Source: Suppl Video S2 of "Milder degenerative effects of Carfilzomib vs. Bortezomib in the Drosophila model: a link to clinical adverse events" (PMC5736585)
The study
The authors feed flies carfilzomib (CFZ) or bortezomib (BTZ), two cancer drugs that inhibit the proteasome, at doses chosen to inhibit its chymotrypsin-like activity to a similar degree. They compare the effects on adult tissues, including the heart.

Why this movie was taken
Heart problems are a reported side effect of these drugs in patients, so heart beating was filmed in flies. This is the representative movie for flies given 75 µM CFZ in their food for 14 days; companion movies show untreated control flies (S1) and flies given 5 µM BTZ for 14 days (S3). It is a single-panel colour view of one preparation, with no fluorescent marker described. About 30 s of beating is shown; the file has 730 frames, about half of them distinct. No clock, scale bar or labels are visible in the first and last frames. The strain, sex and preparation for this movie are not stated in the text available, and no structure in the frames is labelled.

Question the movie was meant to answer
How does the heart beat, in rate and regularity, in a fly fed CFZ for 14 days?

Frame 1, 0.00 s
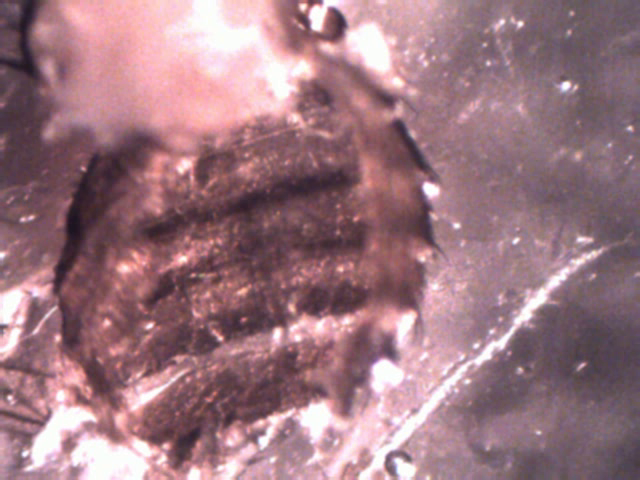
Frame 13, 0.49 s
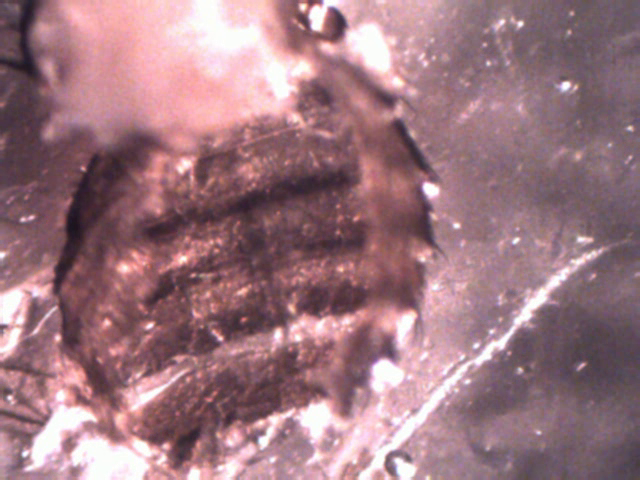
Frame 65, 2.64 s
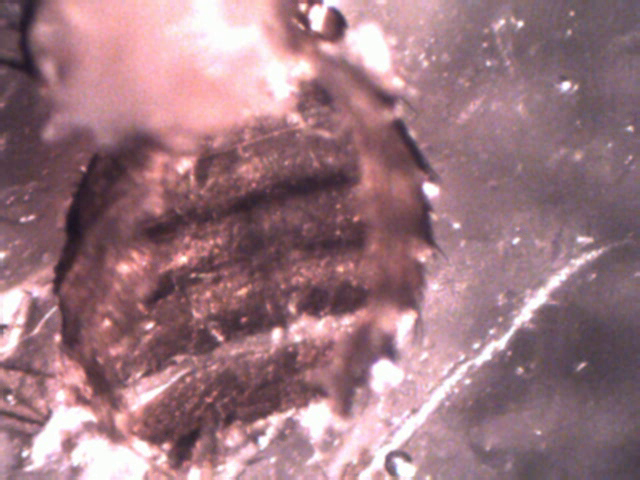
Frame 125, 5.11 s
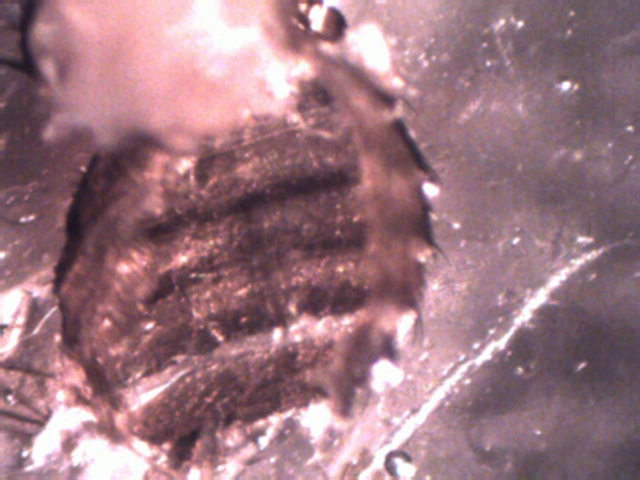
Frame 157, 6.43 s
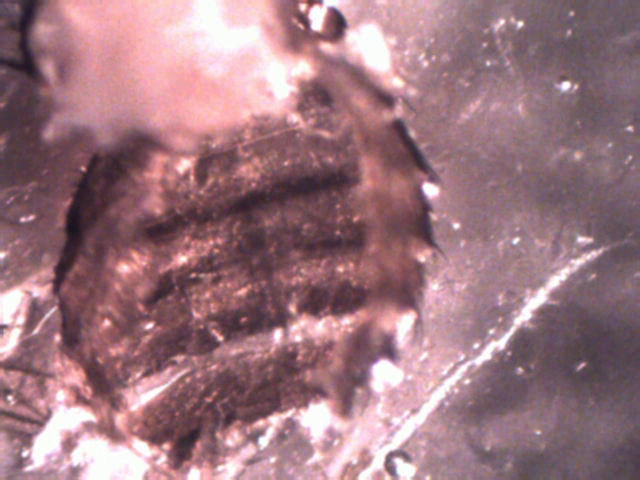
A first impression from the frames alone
Fast bursts alternate with silence, a tachy-brady pattern hidden by the mean rate. Seen: two bursts reach 4 to 5 beats per second, separated by about 14 s of silence, and the recording ends in a second arrest. The mean is only about 2 per second. In the notes the control movie averages about 100 beats in 30 s, so the pace within these bursts is no slower and may be faster than control. Inference: pacemaking is switching between two states and is not uniformly slowed. A mean heart rate would misreport this phenotype. The evidence is one fly per condition.

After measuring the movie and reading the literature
Drug-fed fly heart beats, stops, then beats
In the one carfilzomib-fed fly filmed, the low beat count comes from a heart that beats at about the control fly's pace in two bouts and is completely still for about 14 seconds between them.

Stated first: recurrence across carfilzomib flies and drug causation cannot be tested, because there is one movie per condition; and the test for faster beating than control did not support it.

A fly heart is a tube along the back of the abdomen that beats by itself. In this carfilzomib-fed fly it beats until 6.0 s, lies still until 20.2 s, beats again to 27.6 s and is still when the file ends. The stillness is real: tube motion falls to near background, camera noise continues, frames are not repeated, and drift is under half a pixel. The first reader's pattern is confirmed in 1 of 1 carfilzomib movie, with two bouts.

Fits give about 4.9 Hz and 5.3 Hz in the fast parts of the bouts. But both this movie and the control have only about 12 to 13 analysed frames per second. With the same peak rule, bouts give 3.6-4.2 counted beats per s and control 3.5-4.1. Control fits near 3 Hz, which first made the bouts look fast, are partly a half-rate sampling effect: 9 of 13 control windows have their strongest rhythm at 4.6 Hz or above. The bouts are thus comparable to control, and 'tachy' should be dropped.

'Two states' is also too strong. Bout 1 slows to about 3.2 Hz before stopping; bout 2 rises and falls; faint posterior motion precedes restart. That looks graded. The anterior tube drops out twice while the posterior beats on; conduction failure is a guess.

A body twitch comes about 1.5 s after the last beat. Normal reversal is not supported, though direction is weakly resolved and one of six windows disagreed. A failing dissection remains a serious alternative cause.

Control shows no unmasked gap above 0.78 s. Bortezomib shows 22 events, including movement, with four gaps of 2.6-3.7 s, so pauses are not unique to carfilzomib; the 14 s gap with control-pace bouts appears in 0 of these 2.

The paper already reports carfilzomib asystole and plots mean beats per 30 s, about 40 at this dose; this movie gives 43-54. Long pauses with restart are known in stressed larval hearts, and asystoles in ageing hearts. What remains is small: in this fly, the low mean reflects stopped time and not a slower in-bout pace.

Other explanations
1) Deteriorating semi-intact preparation instead of drug (about 35% as the CAUSE; compatible with the pattern above). One fly per condition cannot separate them.
2) Ordinary reversal of beat direction with a pause between (about 8%). Reversal is normal in intact flies (PMC5362267). Against: posterior-first lag of about 60-80 ms in 5 of 6 windows across both bouts; 1 of 6 gave -164 ms, about one cycle off; direction is weakly resolved at 12 frames per s.
3) Mechanical arrest (about 7%): strain or osmotic shock stops larval hearts (PMC2932686). Against: body twitch at about 7.5 s comes after the last beat at 6.0 s; control body movement is not followed by arrest. Strain or saline effects before filming are not excluded.
4) Conduction block hiding beats (below 3% for the long gap): all three tube regions are silent.
5) Frozen frames, drift, defocus or aliasing creating the silence (below 2%): checks. Aliasing does affect every rate value.
6) Uniform slowing (below 3%): excluded by 14 s silence between bouts counted at control pace.

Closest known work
Nearest: PMC5736585 (source, opened): same movie; reports CFZ asystole and reduced mean count. What is left: in this one fly, in-bout pace is about that of the control movie and the gap is about 14 s. PMC2932686 (opened, passages): larval hearts in hypo-osmotic shock show periodic pauses of 30-40 s with spontaneous restart; same run-pause-run form, other stage and trigger, with bradycardia first. PMC4087024 (opened, passages): old fly hearts slow and have more asystoles and ectopic beats, asystoles also rise with CaMKII inhibition; no proteasome drug. PMC5459509 (opened, passages): KCNQ and sei mutants show bursts of action potentials with fibrillatory contractions; only a loose likeness. PMC5362267 (opened, passages): normal reversal, only occasional diastolic pauses. PMC11504385 (abstract only): BTZ and CFZ effects on cardiac and vascular function, no fly pacemaker data.

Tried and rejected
'Faster than control': an earlier reading rested on two-harmonic control fits near 3 Hz; sampling simulations and single-sinusoid fits showed these can be half the true rate, and equal-rule counts agree between bouts and control, so it is withdrawn. Simulation also shows counts fall short of true rates above about 5 Hz, so absolute rates in both movies are uncertain. Frozen frames, drift, noise. Body twitch as trigger: about 1.5 s too late. Direction reversal: not consistent, weakly resolved. In-bout beat-to-beat variability: discarded, intervals are quantised at 82 ms. S1 and S3 time bases assume a 30 s duration. Earlier BTZ count of 13-16 was threshold-dependent; a lower fixed threshold gives 22 events including movement.

